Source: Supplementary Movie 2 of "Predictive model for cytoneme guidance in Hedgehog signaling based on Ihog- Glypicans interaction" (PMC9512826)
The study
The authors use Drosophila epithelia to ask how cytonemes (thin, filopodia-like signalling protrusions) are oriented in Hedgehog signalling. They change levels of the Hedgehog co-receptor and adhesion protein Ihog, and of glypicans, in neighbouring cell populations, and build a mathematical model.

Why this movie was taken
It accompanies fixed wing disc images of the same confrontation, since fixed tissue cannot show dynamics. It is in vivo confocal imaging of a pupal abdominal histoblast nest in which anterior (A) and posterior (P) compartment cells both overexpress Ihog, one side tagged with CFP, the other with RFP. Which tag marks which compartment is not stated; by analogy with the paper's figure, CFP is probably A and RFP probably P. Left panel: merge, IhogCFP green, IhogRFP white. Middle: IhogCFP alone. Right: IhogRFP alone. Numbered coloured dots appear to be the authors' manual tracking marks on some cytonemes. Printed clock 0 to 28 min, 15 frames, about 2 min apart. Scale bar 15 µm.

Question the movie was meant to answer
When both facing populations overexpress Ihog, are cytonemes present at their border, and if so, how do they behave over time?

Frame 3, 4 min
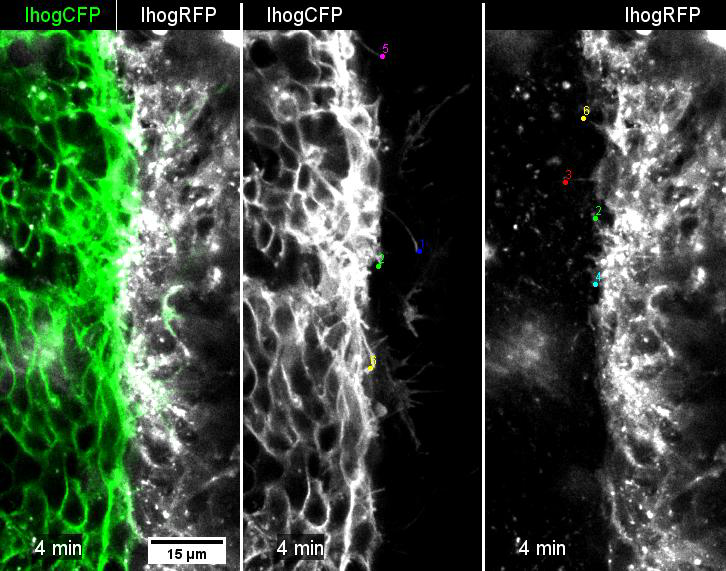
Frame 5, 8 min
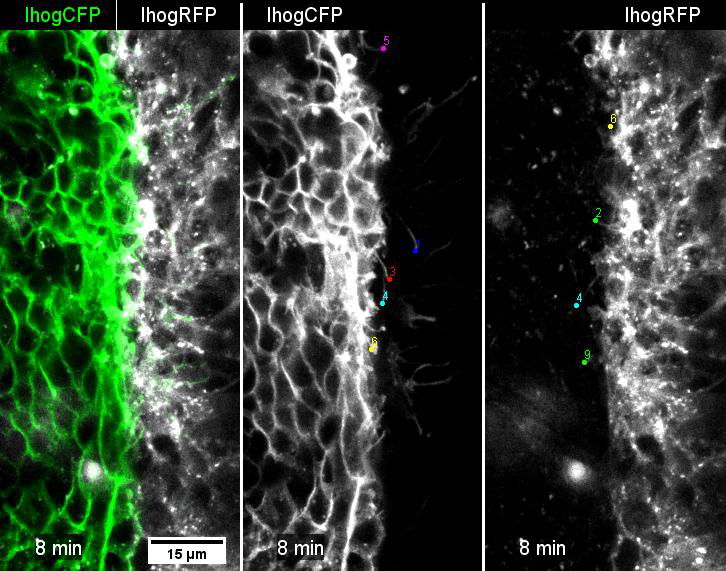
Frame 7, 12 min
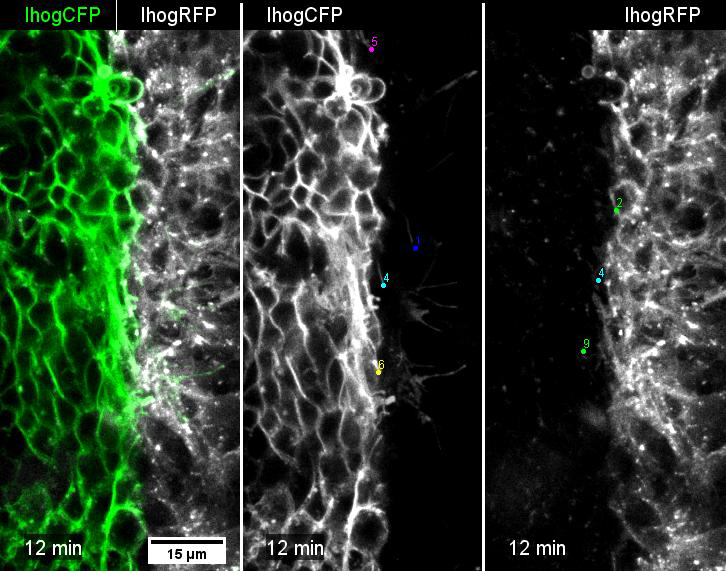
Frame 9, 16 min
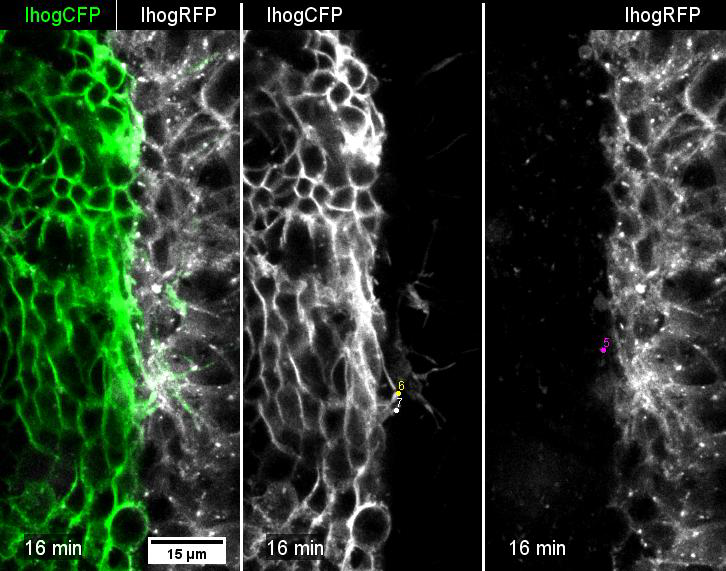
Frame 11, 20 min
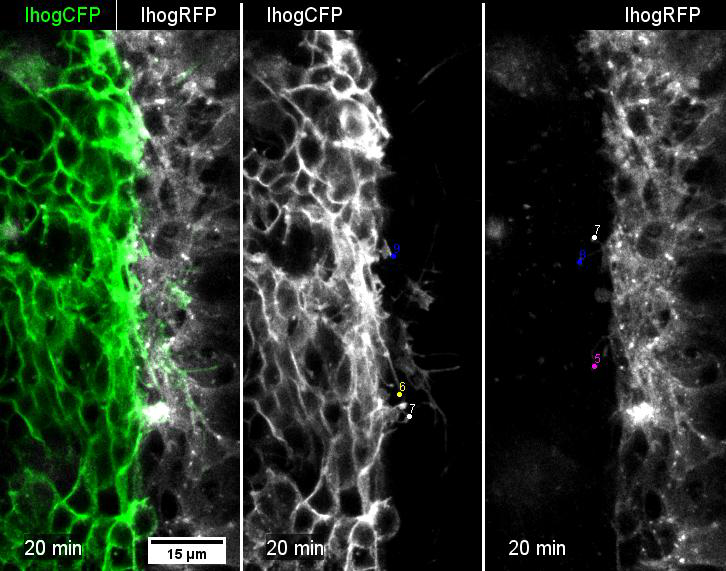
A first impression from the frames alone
A rounded IhogRFP-channel body about 5 µm wide travels under or over the IhogCFP cells and approaches the front before the intense patch appears. Frames: a compact bright body appears at 6 min, is brightest and sharpest at 8 min, and is seen blurred at 10, 12 and 14 min, each time displaced along the front and slightly toward it. A faint glow at 16-18 min may continue the track. The path is roughly 15 µm in 8-10 min, far more than the few micrometres the epithelial cells slide. The notes do not mention it. Inference: a migrating cell-sized object in another layer, such as a haemocyte carrying IhogRFP debris or autofluorescent material, would fit the size, speed and blur. Haemocytes are known to patrol under pupal epithelia. The intense IhogRFP patch at 20 min arises about 8-9 µm from the last faint position, so a passing cell is an alternative to Ihog clustering there, but the link is a guess. Out-of-focus fat body or separate bodies drifting through focus could mimic one track.

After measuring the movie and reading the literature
A roaming body beneath the tissue lights up
In one movie, one rounded red-channel object about 4 to 5 µm wide drifts some 14 µm along a tissue boundary in 8 min, and it may be what flashes at the boundary 6 min later; it looks like a wandering blood cell or cell debris in another layer, but nothing in the movie identifies it.

What cannot be tested comes first. The movie has no depth information and no blood cell marker, and no other movie of the paper is an in vivo pupa. Identity and layer are therefore inferences about one body in one movie.

The body is real. It is distinct in 6 of 10 frames from 0 to 18 min, faint in one, and blended with the front in three. It is already present at 0 min and near the same place at 6 min, which corrects the first reader. In the five frames from 6 to 14 min it moves about 14 µm, while the tissue moves 1 to 3 µm. Continued to 18 min, with less certain positions, the net movement relative to the CFP cells is 16 µm, crossing two to three CFP membranes in 4 of 4 reference frames. A broad glow moves the opposite way, so drift alone does not explain both. A blind blob search recovered the body in only 5 of 10 frames, so exchange of objects at the dim times is not excluded.

A haemocyte carrying RFP-labelled debris, or a free fragment, is the simplest account. Pupal haemocytes and fat body cells move at 2.5-3.5 µm/min, and small motile blood cells populate the pupal abdomen. The measured mean, 1.8 µm/min, is below that range and the body is small for a plasmatocyte. CFP gives no consistent excess, being highest by median in 1 of 7 frames, which disfavours broadband autofluorescence but leaves red-only autofluorescence open.

The front patch at 20 min is one event. It ranks first among one-frame RFP flashes, and the body supplies the next three. Its edge sharpness is within the body's range, and a random flash would fall so near in that frame with about 0.4% chance, though that estimate is post hoc. Against this, it lies 6.7 µm from the last position, beyond all six earlier steps; it is larger and less compact than the body, and it sits in a bright cluster touched by CFP protrusions. I put a shared identity at 0.55, so brief membrane accumulation remains a close rival. The body does not explain the gradual loss of puncta.

The paper uses this movie for cytoneme lifetimes only. Its disc figures of the same confrontation show no moving body. Wandering cells under pupal epithelia are known. What remains is a caution: one flash in this movie should not be read as Ihog clustering until the original z-stacks are checked.

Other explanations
(1) Static deep structure with sample or focal drift: tissue moved 1-3 µm and the broad glow the opposite way. Focus change may cause the flicker. 0.04. (2) Several objects drifting through focus: cannot be excluded at 2, 4, 16 and 18 min; other objects exist, and the blind search recovered the body in only 5 of 10 frames. From 6 to 14 min a single track is likely. About 0.15 for the whole track. (3) Fat body cell: swims at 2.3 µm/min in the abdomen but these are giant cells. 0.05 for the compact body; plausible, untested, for the broad glow. (4) Autofluorescence: broadband form disfavoured by the absent CFP excess at 0 min, but CFP is highest in 1 of 7 frames by median and 2 of 7 by 10th percentile, CFP display gain is unknown, and red-only autofluorescence stays open. (5) For the patch: brief Ihog clustering or membrane folding where CFP protrusions 6 and 7 touch. Its irregular shape in an RFP-bright cluster favours this; loss within 2 min speaks against. 0.4. (6) Rounded or dividing cell fixed in the sheet: does not cross 2-3 membranes. 0.03.

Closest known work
Nearest: PMC6113741 (opened, passages), motile haemocytes and fat body cells under pupal epithelium at 2.5-3.5 µm/min. Same: pupa, cells moving beneath epithelium, similar speed. Differs: labelled cells, wounds. PMC12148041 (opened, passages): unwounded abdominal fat body cells, 2.3 µm/min, giant. PMC10560556 (opened, passages): small, highly motile PSC-like blood cells in the pupal abdomen; haemocyte debris uptake. PMC6101747 (opened, passages): haemocytes in pupal wing. PMC3931798 (opened, passages): free-moving haemocytes under butterfly wing epithelium. PMC5565369 (opened, passages): histoblast cytoneme movies; passages returned mention no such bodies. PMC3314956 (opened): no match for haemocyte, macrophage or engulf. PMC11472926 (opened, passages): larval epidermal cell death. PMC3863427 (abstract only): ecdysone activates haemocyte motility. Left as new: only that one unlabelled body of this kind is visible in this cytoneme movie and is a candidate source of its 20 min flash.

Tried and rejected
Withdrawn from my first draft: that every frame holds a single candidate near the last position (blind search found the body in 5 of 10 frames), and that the patch is sharper than the body (0.174 lies within 0.113-0.190). Also corrected: the movie legend does give A green and P grey. Drift as cause: too small. CFP excess under the broad glow: position-matched CFP was highest in only 1 of 5 frames by median, 2 min, so not established. Gaussian fits failed at 2, 4, 12, 16 and 18 min. The automatic second-body track at 10-16 min is unreliable. Body as cause of puncta loss: decline is gradual. Depth and identity could not be tested.

